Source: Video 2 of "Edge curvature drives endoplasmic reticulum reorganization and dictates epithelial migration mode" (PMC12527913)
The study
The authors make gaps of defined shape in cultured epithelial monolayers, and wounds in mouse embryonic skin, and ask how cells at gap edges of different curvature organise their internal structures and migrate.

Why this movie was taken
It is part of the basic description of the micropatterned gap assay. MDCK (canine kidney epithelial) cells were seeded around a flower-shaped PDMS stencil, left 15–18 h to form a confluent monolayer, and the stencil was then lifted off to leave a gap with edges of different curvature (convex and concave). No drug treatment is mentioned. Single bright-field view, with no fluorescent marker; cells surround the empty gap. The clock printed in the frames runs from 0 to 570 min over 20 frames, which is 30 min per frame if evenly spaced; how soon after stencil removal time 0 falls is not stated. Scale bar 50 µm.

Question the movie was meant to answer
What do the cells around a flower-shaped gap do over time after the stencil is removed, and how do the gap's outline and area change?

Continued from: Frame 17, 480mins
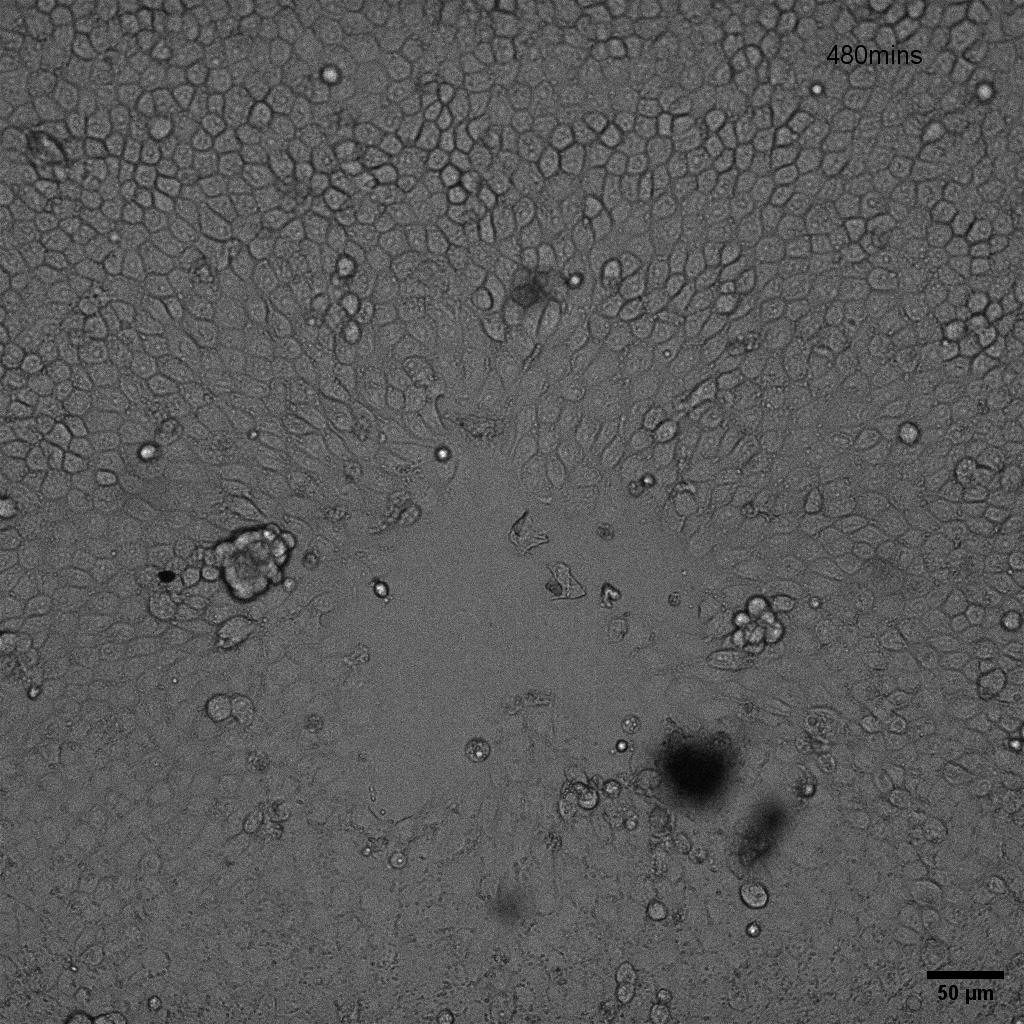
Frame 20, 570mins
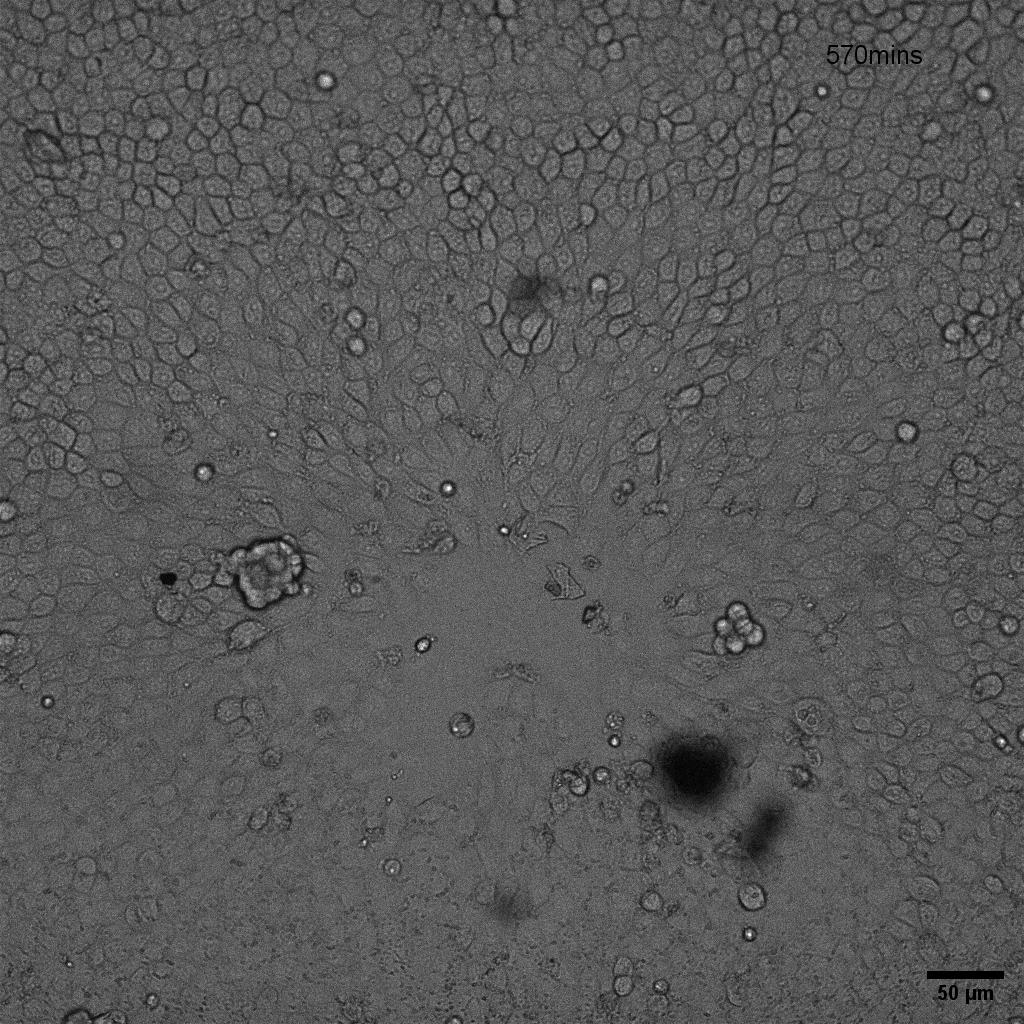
The epithelium is still closing the gap as a stretched, connected sheet at the end of the movie. The two tips beside the top recess have nearly or fully joined, so thin, elongated cells fill most of that lobe. The upper-left tip's bead moved about 23 µm, speeding up over the interval. Material on the upper-right, left and bottom fronts moved about 20 µm, while the clumps followed by about 12 µm and a particle farther back on the left by only about 4 µm. The broad cell at the lower tip still leads from below, with a ragged, granular margin, and now indents the opening.

Cells have advanced around or over the forked fragment. Another fragment stayed still until a rounded cell on the right front reached it, then shifted about 16 µm. A bead that had long lain still near the left front moved about 45 µm, more than half of it in the first 30 min, while cell material beside it moved only about 20 µm. It was probably dislodged by the margin and then rolled or was pushed. The margins therefore exert force on what they meet. Crawling fits, but does not exclude a cable.

An irregular opening remains, very roughly 150-190 µm long, its flower outline largely lost. Final sealing is not seen.

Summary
MDCK cells form a junction-coupled sheet. When free space opens, border cells can crawl on lamellipodia or tighten a shared actomyosin cable, and their junctions pass the pull backward. Bright field shows movement and shape but neither actin structure.

At 0 min, many border cells were rounded and piled around a flower-shaped gap roughly 500 µm across. Over the first hour they spread and advanced, probably helped by release from crowding. By 120-210 min the slow top recess had caught up, and followers were visibly carried inward. By 300 min most lobes had shallowed. By 390 min the two upper tips led, with spindle-shaped cells behind them, sharpening the top recess. They converged at 480 min and had nearly or fully joined by 570 min, when an irregular opening very roughly 150-190 µm long remained. From 60 min to the end, a broad, ragged-edged cell led the lower tip like a leader cell, and that tip's front moved about 160 µm over the movie.

Thin, ragged margins make crawling the likelier main drive. Smooth dark arcs came and went. The most lasting, at the lower left, bounded one of the slowest edges, about 35-40 µm from 60 to 480 min. Cable tension in recesses therefore remains possible but unproven. Actin-labelled movies from the same study show a continuous actin bundle along a concave edge and broad lamellipodia at a convex one, so both could operate here.

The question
The movie answers clearly that the surrounding epithelium advances from all sides as a connected sheet and shrinks the gap. Area falls to about 55% by 210 min, about 30% by 390 min and roughly a tenth by 570 min. The last values are uncertain because the margins are thin, and final sealing is not shown.

The outline changes unevenly: the flower at 0 min remains lobed at 210 min, becomes a rounded polygon around 300 min, resharpens at the top at 390 min, and is mostly lost by 570 min.

How curvature affects speed is answered only partly. In earlier MDCK gaps, recesses advanced faster than tips (PMC4510701). Here the order is mixed: by 210 min the top recess had moved about 85 µm but the right recess only about 20 µm, with measured tips between roughly 45 and 80 µm. Initial cell spreading differed, and no internal structures were labelled.

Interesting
1. The sheet seems stretched in a gradient. The left clump of cells travelled nearly 90 µm, a dark particle behind it about 50 µm, and the clump near the upper-left corner hardly moved. Followers may be stretched by pulling from the front, or spreading after crowding. The gradient is fairly sure, its cause less so. Nuclear tracking with traction and monolayer stress microscopy, at different starting densities, would test this.

2. Two clumps on the sheet lose rounded cells. The right one falls from about a dozen at 60 min to six or seven at 570 min, and the lower-left one from roughly ten to two or three flatter cells, while the large left clump persists. Some cells may re-enter the epithelium, or they may detach or die. The shrinkage is fairly sure, its cause not, because the cells overlap. Mosaic membrane labelling with a caspase reporter and confocal stacks would distinguish these.

3. One inert fragment lay still until the right front arrived, then shifted inward by about 16 µm, and a bead near the left front moved about 45 µm after hours at rest, whereas the forked fragment stayed in place. Cells may push or dislodge loosely attached objects and crawl around or over firmly attached ones. The movement is fairly sure, the mechanism a guess. Beads of graded adhesion, imaged with labelled actin and Arp2/3 or myosin inhibitors, would test it.

